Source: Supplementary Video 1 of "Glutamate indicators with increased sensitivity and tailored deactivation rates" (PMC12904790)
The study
The authors mutate iGluSnFR3, a fluorescent protein glutamate indicator displayed on the cell surface, and compare the resulting variants in cultured rat neurons and in the mouse brain.

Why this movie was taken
It is an example from the 'optical mini' screen, which images spontaneous synaptic glutamate release in primary rat neuron cultures (14 days in vitro). Tetrodotoxin blocks action potentials; sucrose is added to the buffer to enhance release. Three panels, each a different culture, labelled at the start: iGluSnFR3 v857 (left), iGluSnFR4f (middle), iGluSnFR4s (right); the last two are new variants. Cyan is structure: the raw recording low-pass filtered at 4 Hz, gamma 0.5. Red is the residual, high-pass filtered recording (rapid fluorescence changes), no gamma. Colour scales match across panels. Widefield, 63x oil objective, acquired at 100 Hz; played at 0.5x the original speed. No clock or scale bar is visible in the supplied frames.

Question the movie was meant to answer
Where and when do spontaneous fluorescence changes appear with each indicator, and how do the three panels compare in their intensity, number and duration?

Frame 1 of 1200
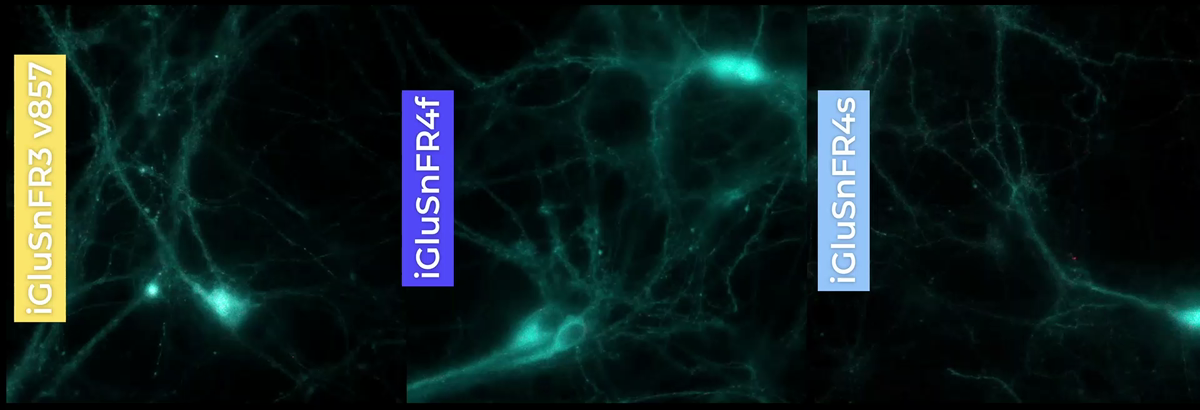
These rat neurons, two weeks in culture, have built a mesh of dendrites and axons, and they carry a glutamate-binding protein fused to a fluorescent protein on their outer surface. When a vesicle fuses at a presynaptic bouton, glutamate crosses the cleft, binds the indicator and brightens it. Diffusion and transporters normally clear the cleft within milliseconds, so how long a flash lasts should depend largely on how quickly each indicator lets glutamate go.

Tetrodotoxin blocks the sodium channels that carry action potentials, so boutons should release independently, mostly one vesicle at a time, while hypertonic sucrose raises the fusion rate. The experiment therefore asks how well each variant reports these small, local packets.

At this moment almost no release is reported. That need not mean the boutons are silent: a high-pass filter has no history at the very start of a recording, so it may hide rapid changes here. The slow signal outlines bright cell bodies, thick dendrites and thin, beaded or spiny-looking processes in all three cultures, showing resting indicator on the membrane. Only a faint point beside the main dendrite in the iGluSnFR4s culture may be a release event, which one frame cannot establish. The bright puncta along the iGluSnFR3 neurites belong mainly to the slow signal, so they are probably indicator-rich varicosities or aggregates. Baseline brightness also reflects expression and cell density, so it does not rank the indicators.

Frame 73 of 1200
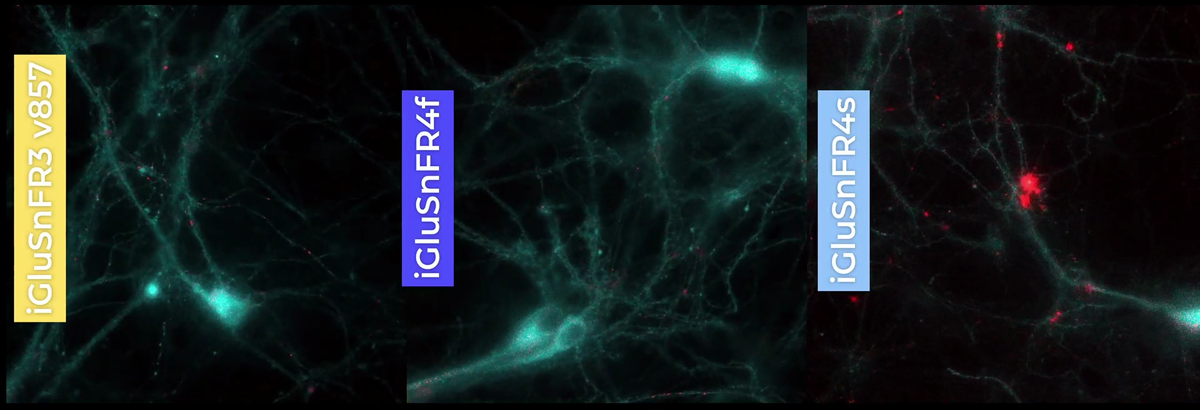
Boutons in the iGluSnFR4s culture are now visibly releasing glutamate at many separate sites. Seven sites are lit within four frames of the start, as quickly as a filter would settle, so the culture was probably already active. A large flash at the main dendrite's lower division peaks near frame 7 and fades in place over about 20 frames, alongside another on the neurite bundle. Small flashes follow along the main dendrite, its finer branches and neighbouring processes, in a changing set, as expected when tetrodotoxin leaves each bouton to fuse vesicles on its own. One site at the dendrite's upper fork flashes strongly, dims, then lights again, so either one bouton released twice or close neighbours took turns.

The largest event comes last: a lobed flash covers the frilly membrane where the upper dendrite divides. Its spread suggests several vesicles or adjacent boutons, with glutamate spilling onto nearby indicator; widefield blur may enlarge it.

The iGluSnFR4f neurons report one strong, compact flash near frame 55 that falls to about a fifth of its peak within 4 frames, besides smaller ones; the iGluSnFR3 neurons show only a few, mostly weak points. Slower glutamate unbinding in iGluSnFR4s would keep flashes visible longer and put more in view at once, but brighter responses or a more active culture could add to that.

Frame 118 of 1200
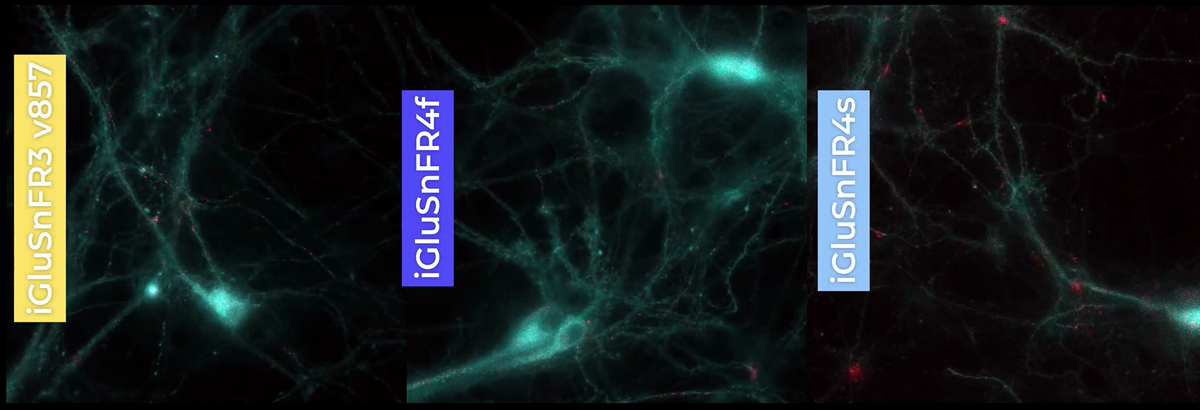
The large glutamate signal at the iGluSnFR4s dendrite's fork is now clearing: it shrinks step by step to a few residual spots over about 30 movie frames and is gone by the end, with no wave spreading along the dendrite. Glutamate itself should leave within milliseconds, so this tail probably reflects slow unbinding from the indicator, perhaps prolonged by further vesicles. Meanwhile other boutons fire independently: one on a fine branch beside the fork stays visible across several samples, while a strong flash on the shaft below has nearly faded by the next sample, so durations vary.

The iGluSnFR4f neurons also report strong release, including a bright, compact flash absent in the samples just before and after it. The iGluSnFR3 flashes are weaker and equally brief. This strengthens the case for slower kinetics in iGluSnFR4s, although brighter events also stay above visibility longer, and the high-pass filter trims slow tails.

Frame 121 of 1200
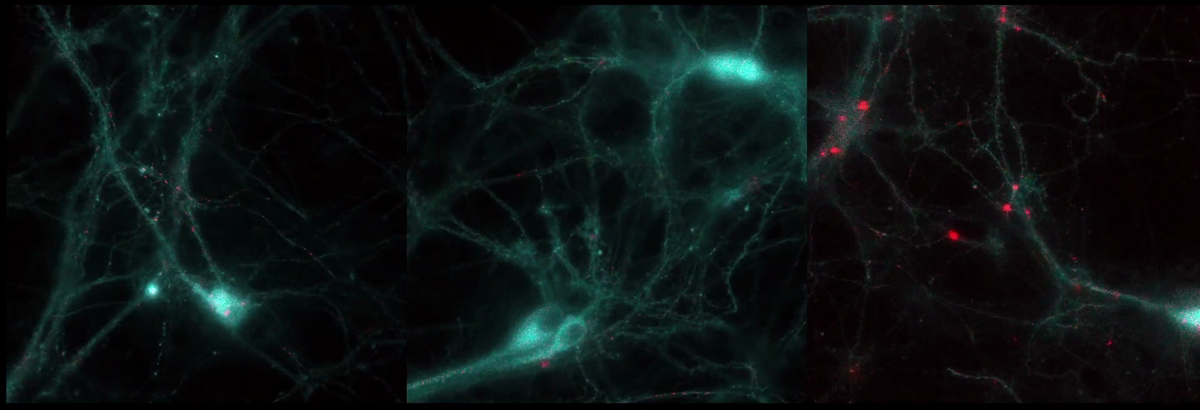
A fresh group of sites in the iGluSnFR4s culture releases glutamate almost together: between two consecutive frames, flashes appear on an isolated fine process, at two points where the upper dendrite branches, and beside a site already lit farther up. They then stay bright for the remaining frames. This abrupt rise and slow loss fit fast glutamate binding with slower unbinding. With action potentials blocked, the shared timing is probably chance under sucrose-boosted release, although a local calcium rise in a common axon could also do it. The cluster on the neighbouring neurite bundle was hidden by the label, so its onset is unknown.

An earlier iGluSnFR4s flash, away from the dendrite, loses much of its signal in one frame and leaves a faint tail, so duration varies even with one indicator. The iGluSnFR4f neurons lose one flash within about two frames, while others appear near a distal process and beside the cell body. Several faint iGluSnFR3 points hold the same level over these few frames. They may be residual noise or boutons releasing repeatedly, and so say little about how fast this indicator lets glutamate go.

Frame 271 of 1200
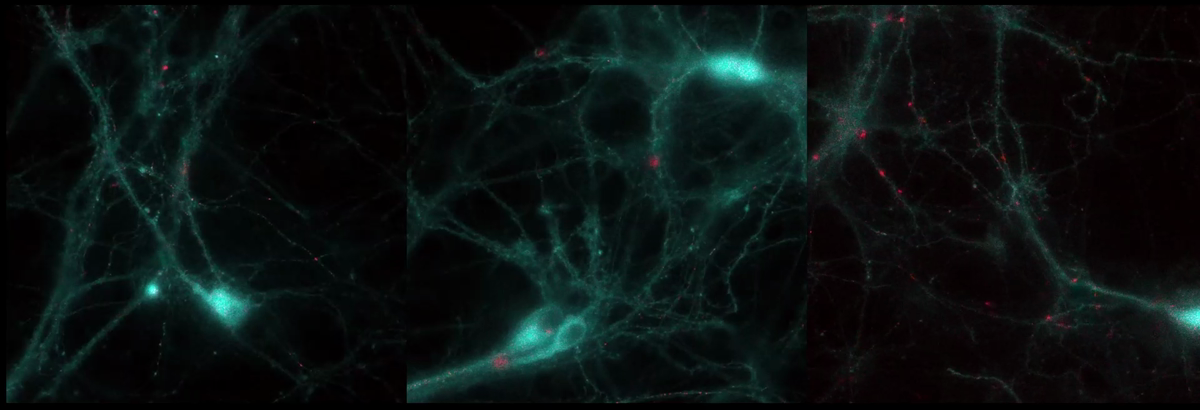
Release in the iGluSnFR4s culture keeps moving among sites but returns to the same neighbourhoods, as expected if boutons fuse vesicles independently and some have a higher release probability. The upper branches that were lit are quiet one sample later, when sites below the dendrite's lower division fire. The frilly upper fork then glows. Later, four large flashes follow within about 20 frames: the lower division, the branch beneath it, the top of the main dendrite, and the edge of the neurite bundle. The branch flash halves in 4 to 6 frames; the bundle flash takes about 14, and the lower division smoulders with renewed release. Their size suggests several vesicles or crowded boutons, with some glutamate spillover. Activity jumps between separate processes rather than travelling along one, which argues against a spreading wave.

The iGluSnFR3 neurons show a few compact flashes, including one site lit twice with dark samples between, so some of these weak points are real release. The iGluSnFR4f neurons are far from quiet: strong, compact flashes arise beside the upper cell body, above it, and near the lower dendrites. Each loses at least half its signal within 2 to 4 frames, faster than comparably bright iGluSnFR4s flashes. iGluSnFR4s still shows the most sites, but differences in synapse number or activity between cultures remain possible.

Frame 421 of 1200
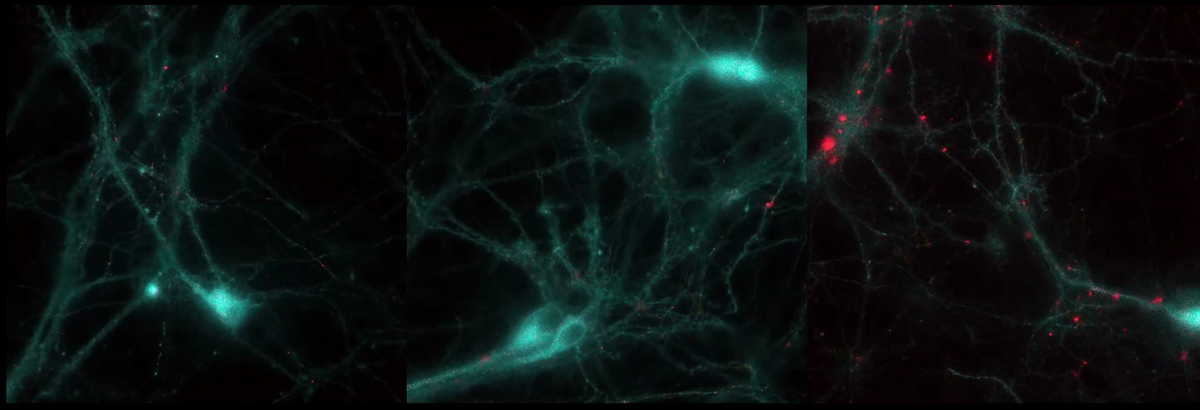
Boutons along the thick neurite bundle and around the main dendrite's lower division share the largest iGluSnFR4s signals, and the focus shifts from place to place: lower division, bundle edge, upper bundle, the branches below the division, the bundle again. The largest flash of the interval, below the lower division, starts near frame 399 and halves in about 16 frames; a broad hub flash with smaller neighbours follows. Crowded synapses above and below focus may merge in the bundle, so size alone cannot show multivesicular release. On a fine branch below the bundle, the active site moves outward and later back, which fits independent fusion better than a travelling wave.

With decays this long, flashes accumulate in view, but frequent fresh release is also needed to keep so many sites lit.

Two iGluSnFR3 sites glow for roughly 20 to 40 frames, one near the cell body brightening again and again. Isolated flashes fade within a few frames, so these boutons are probably releasing repeatedly. Other iGluSnFR3 sites join briefly near frame 343, then the culture grows quiet. The iGluSnFR4f neurons report several strong flashes, two near frames 365 to 369 and three lit together near 409. Most lose half their signal within 2 to 6 frames, which fits faster unbinding than in iGluSnFR4s.

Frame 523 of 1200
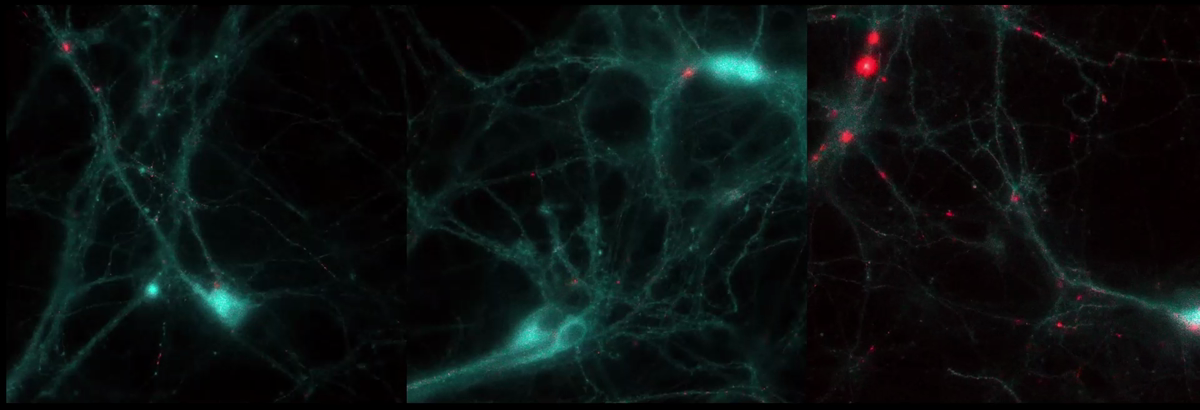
Boutons along the thick neurite bundle in the iGluSnFR4s culture fall nearly quiet, then build back to the strongest release so far. Between these bursts a lobed flash appears and vanishes below the lower division of the main dendrite, so the two neighbourhoods are not simply rising and falling together. The final bundle flash is a smooth, round disc centred on one point, which suggests one intense source, perhaps several vesicles fused at a bouton, with glutamate spreading to nearby indicator; defocus could widen it too.

The iGluSnFR4f neurons release at shifting sites. Their largest flash here, on a thick process near frame 483, halves in about 6 to 8 frames and leaves a tail for 20, so big releases can outlast this indicator's usual 2-to-4-frame fade. Other flashes arise on a curved neurite and beside a cell body. One site at the culture's edge brightens across two samples, and a brightening signal needs further release rather than slow unbinding alone.

The iGluSnFR3 neurons show only scattered small flashes until several sites light together at the end, two along one neurite. That may be chance or a shared axon. Even this sensor's weaker record therefore contains clear events, but still fewer than iGluSnFR4s.

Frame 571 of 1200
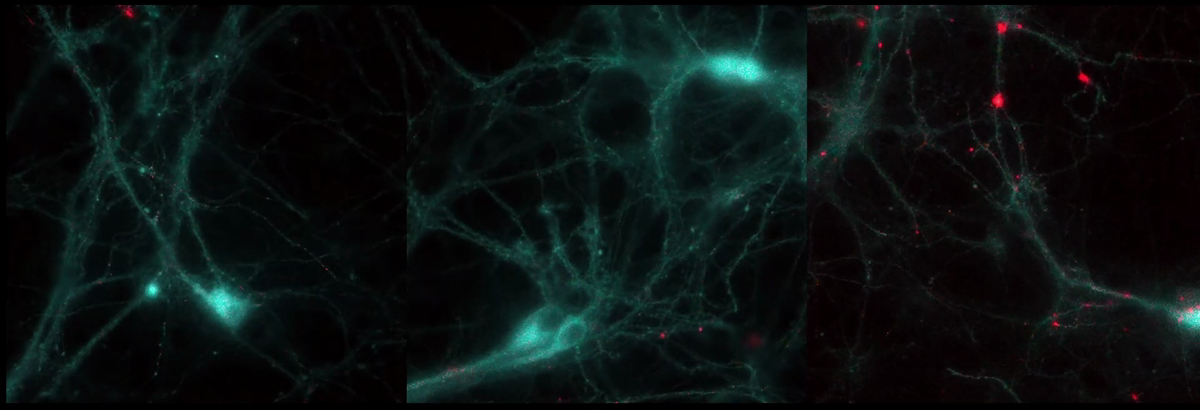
Several iGluSnFR4s release sites now show their full decay. The round flash on the neurite bundle shrinks at its rim from the first few frames, while its centre stays bright for about 20, then fades in place; the site is dark roughly 45 frames after onset. The centre starts at the top of the display scale, so its flat phase is not evidence of continued release. Another, where a fine branch leaves the hub, appears and fades over about 24. Both contract onto their own centres without travelling, as expected if each site was lit briefly and the indicator then released its glutamate slowly. At the main dendrite's upper fork the signal brightens before fading, so further release probably occurred there. Activity then shifts from the bundle to an upper branch, where a new large flash appears as the hub goes quiet.

Over the same spacing, the distinct iGluSnFR4f flashes and the iGluSnFR3 group mostly disappear by the next sample. Some small iGluSnFR4s puncta outlast them, so brightness alone is a weaker explanation, and this is the best evidence yet for slower unbinding in iGluSnFR4s. Repeated release remains possible.

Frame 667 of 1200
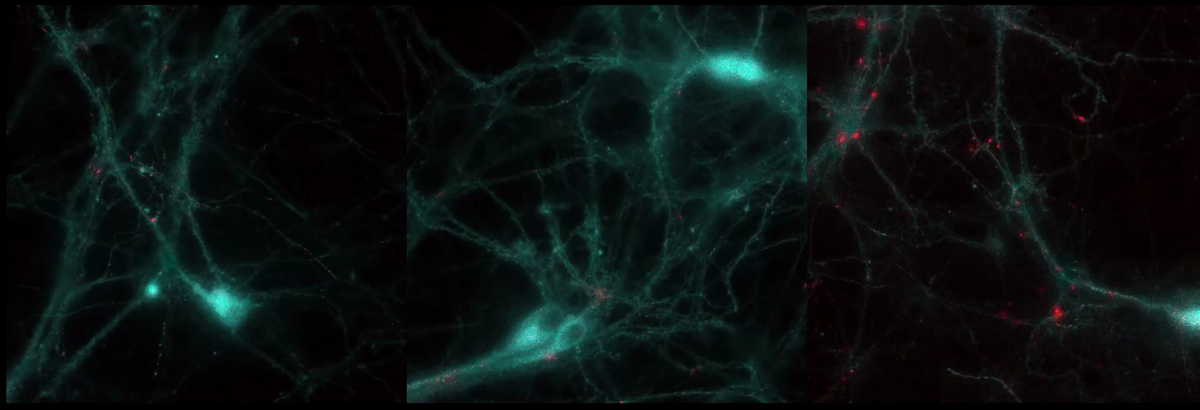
Release in the iGluSnFR4s culture shifts from a few intense sites to many small ones. A large round glutamate signal appears low on the neurite bundle near frame 583, followed by others beside the cell body, at the upper fork and at the hub. The first takes about 14 frames to halve and the fork flash about 20, while the earlier shaft flash shrinks in place. As the fork flash fades, several discrete puncta replace it. One lies near its centre and the rest nearby, so the fork probably holds crowded boutons that take turns. The lower division lights, goes dark, then lights again, a clear case of renewed release.

The iGluSnFR4f neurons become more active: compact signals arise above and beside the upper cell body, among the dendrites near the lower cell bodies, then along a thick process. Well-resolved ones halve in about 2 to 6 frames and are nearly gone in 10, so the kinetic gap from iGluSnFR4s holds even for similarly bright flashes, although a large release can still leave a short remnant. The iGluSnFR3 sites stay mostly small and weak.

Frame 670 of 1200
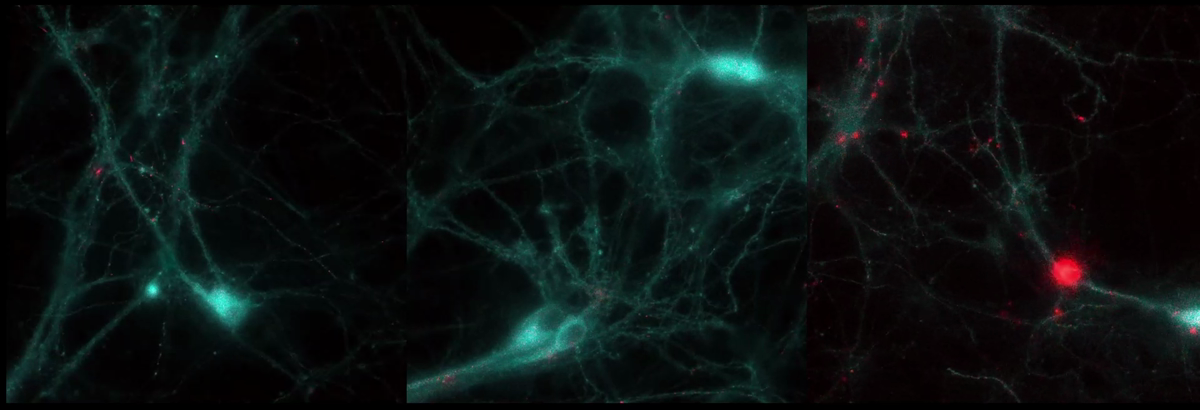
A site at the lower division of the main iGluSnFR4s dendrite suddenly releases a large amount of glutamate. The flash reaches full size almost at once, as a smooth disc with a faint halo, and does not grow afterwards. Its centre is at the top of the display scale, so its true peak is hidden. Fast release and binding, then slower unbinding, would give this shape in time. The disc dwarfs the neighbouring puncta, so one ordinary vesicle seems unlikely; many vesicles, or leakage from a damaged process, could supply that much glutamate. Widefield blur probably adds to the disc and halo, so its edge does not mark how far glutamate diffused.

The burst does not obviously recruit nearby sites: the spot on the branch below dims slightly as it starts. A small distant site and one by the cell body brighten at nearly the same time, probably by chance given how often this culture releases with action potentials blocked.

One iGluSnFR3 site also brightens modestly, while an iGluSnFR4f spot beside the cell body fades within three frames.

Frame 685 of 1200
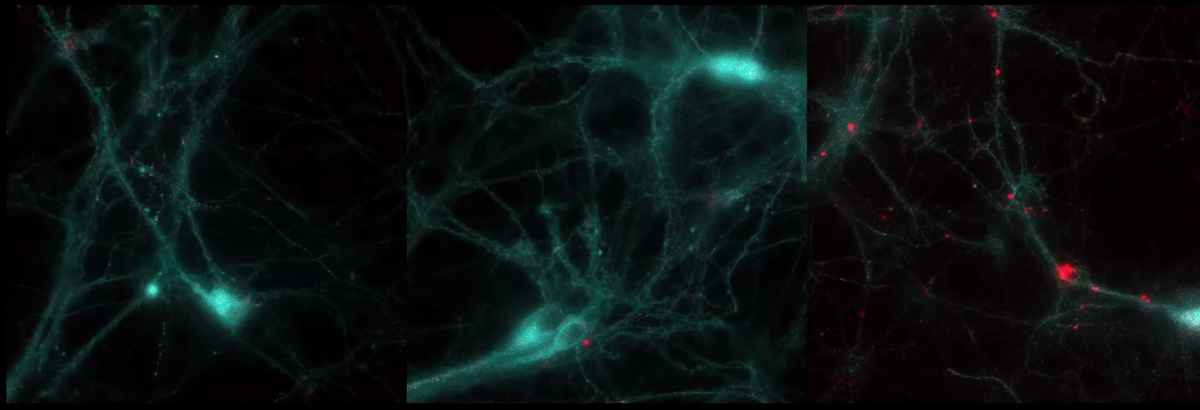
The large iGluSnFR4s burst on the main dendrite's lower division is clearing. Its halo fades first and the disc contracts onto its centre, its area halving within about 12 frames, but a bright core remains after 15 movie frames. The core begins off the top of the display scale, so its steadiness hides a decay rather than proving continued release. The steady shrinkage argues against lasting leakage from a damaged process; a brief, large release fits better. The edge probably disappears first because less glutamate reached it, so its shrinkage need not mean glutamate is moving inward.

Smaller sites give a cleaner view of the indicator. Two puncta below the upper fork appear within three frames of each other, hold for at least four, then dim together, while a bundle spot persists to the end. Later, puncta light along the dendrite toward the cell body. Near and far ones appear in the same sample, so no travelling wave is evident.

One iGluSnFR3 flash appears and largely fades within five frames, consistent with faster unbinding, although it is weaker. A compact iGluSnFR4f flash beside the cell body has only just begun.

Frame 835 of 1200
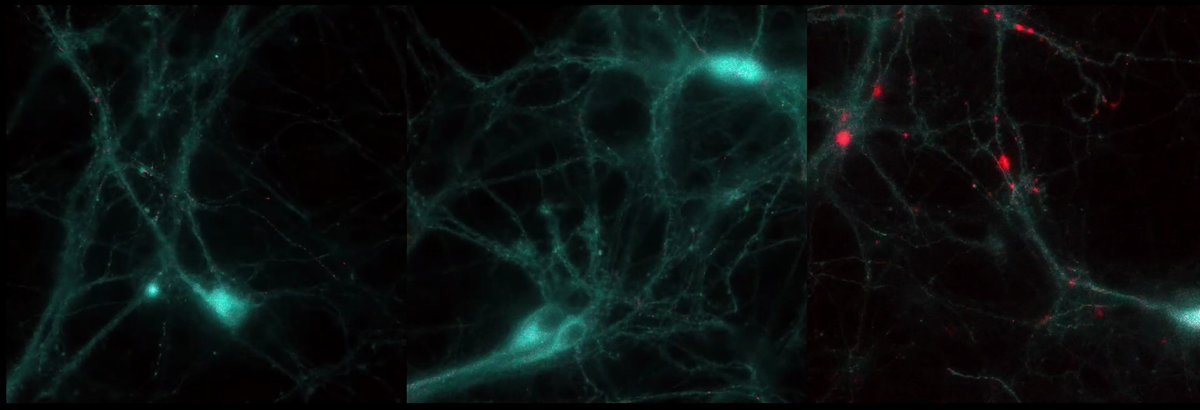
The large iGluSnFR4s burst at the main dendrite's lower division is down to a trace within about 10 more frames, and smaller sites there flash briefly a few frames later, so the process keeps releasing normally; one brief, large release fits better than a leak. Release then comes in uneven rounds: boutons along the bundle and upper branches, a strong flash at the upper fork, scattered sites, and finally strong flashes together on the bundle, above the upper fork and along a distant fine process. Independent fusion can cluster this way by chance.

Several flashes are elongated along their neurite. The indicator sits only on cell membrane, so spreading glutamate would be reported along labelled processes and missed in the gaps; a row of active boutons could look the same.

The iGluSnFR4f neurons produce many strong flashes, beside the cell bodies, on thick processes and at the culture's edge. Most halve within 2 to 4 frames, so strong events can slip between sparse samples. One iGluSnFR3 site near the cell body stays lit for about 40 frames with repeated rebrightening. Another flash there halves in about 4 frames, so the long glow is probably a run of releases at one bouton or close neighbours. The iGluSnFR3 and iGluSnFR4f cultures end nearly quiet.

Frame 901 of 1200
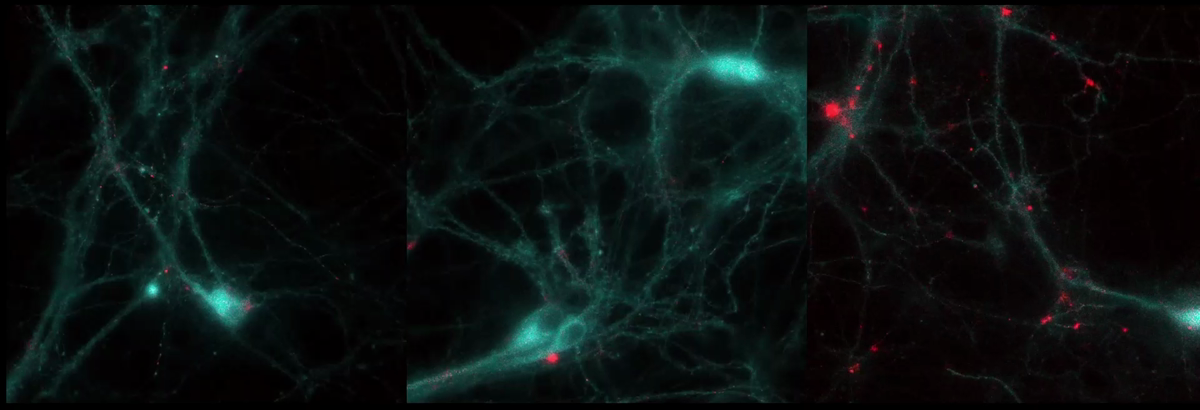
Boutons in the iGluSnFR4s culture keep releasing glutamate at changing sites, and small events now give a better test of the indicator. A compact punctum on a fine branch above the main fork survives three samples, shrinking over 22 movie frames, while its larger neighbour is almost gone after 11. Persistence therefore does not simply follow flash size. Slow unbinding fits the steady fade, though unknown onsets and added vesicles can make durations differ.

On the neurite bundle, the earlier large flash clears within 22 frames. A second flash rises elsewhere and fades as a third appears beside it, suggesting neighbouring boutons rather than one moving signal. Late on, several puncta light around the lower division, so the earlier burst did not silence that neighbourhood.

The iGluSnFR4f neurons report scattered flashes, ending with a strong one beside the lower cell bodies whose decay is not yet seen. Earlier distinct iGluSnFR4f and iGluSnFR3 flashes disappear within 11 frames, again favouring faster unbinding, although the iGluSnFR3 signals are also weaker.

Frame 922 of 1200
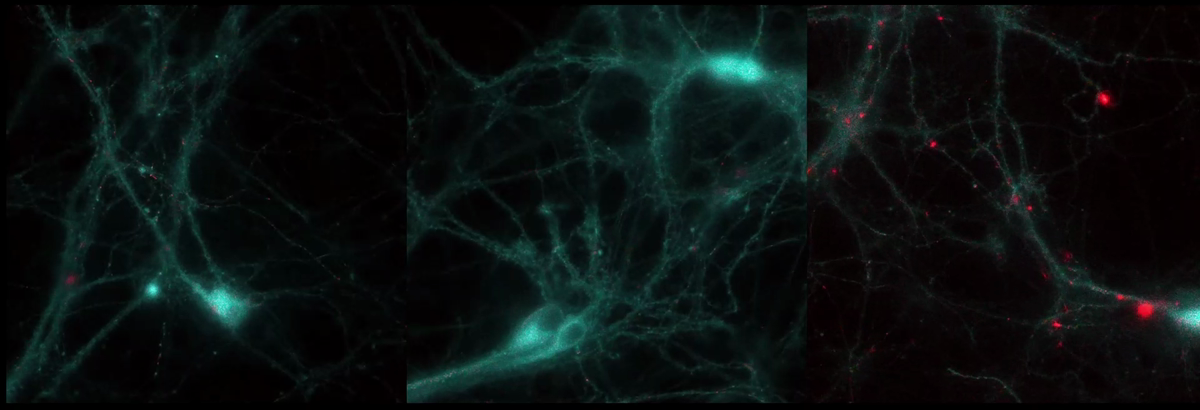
The iGluSnFR4f neurons now show the decay left open last time: the strong flash beside the lower cell bodies is almost gone within 4 movie frames. An iGluSnFR4s hub flash of similar brightness takes roughly 10 to shrink to small puncta. Because both start strong, brightness alone explains this poorly, and faster glutamate unbinding from iGluSnFR4f becomes more likely. Other iGluSnFR4f and iGluSnFR3 flashes also come and go within about 3 or 4 frames, so the two look similarly quick.

One iGluSnFR4s site below the upper fork clearly releases again: its punctum fades over 7 frames, brightens by the next sample 3 frames later, then shrinks over 11. Slow unbinding and repeated fusion therefore both keep sites visible.

Near the iGluSnFR4s cell body, small events precede a large flash that is still widening 3 frames after it is first seen, probably from additional vesicles or spreading glutamate. A separate burst on a distant curled process has just begun.

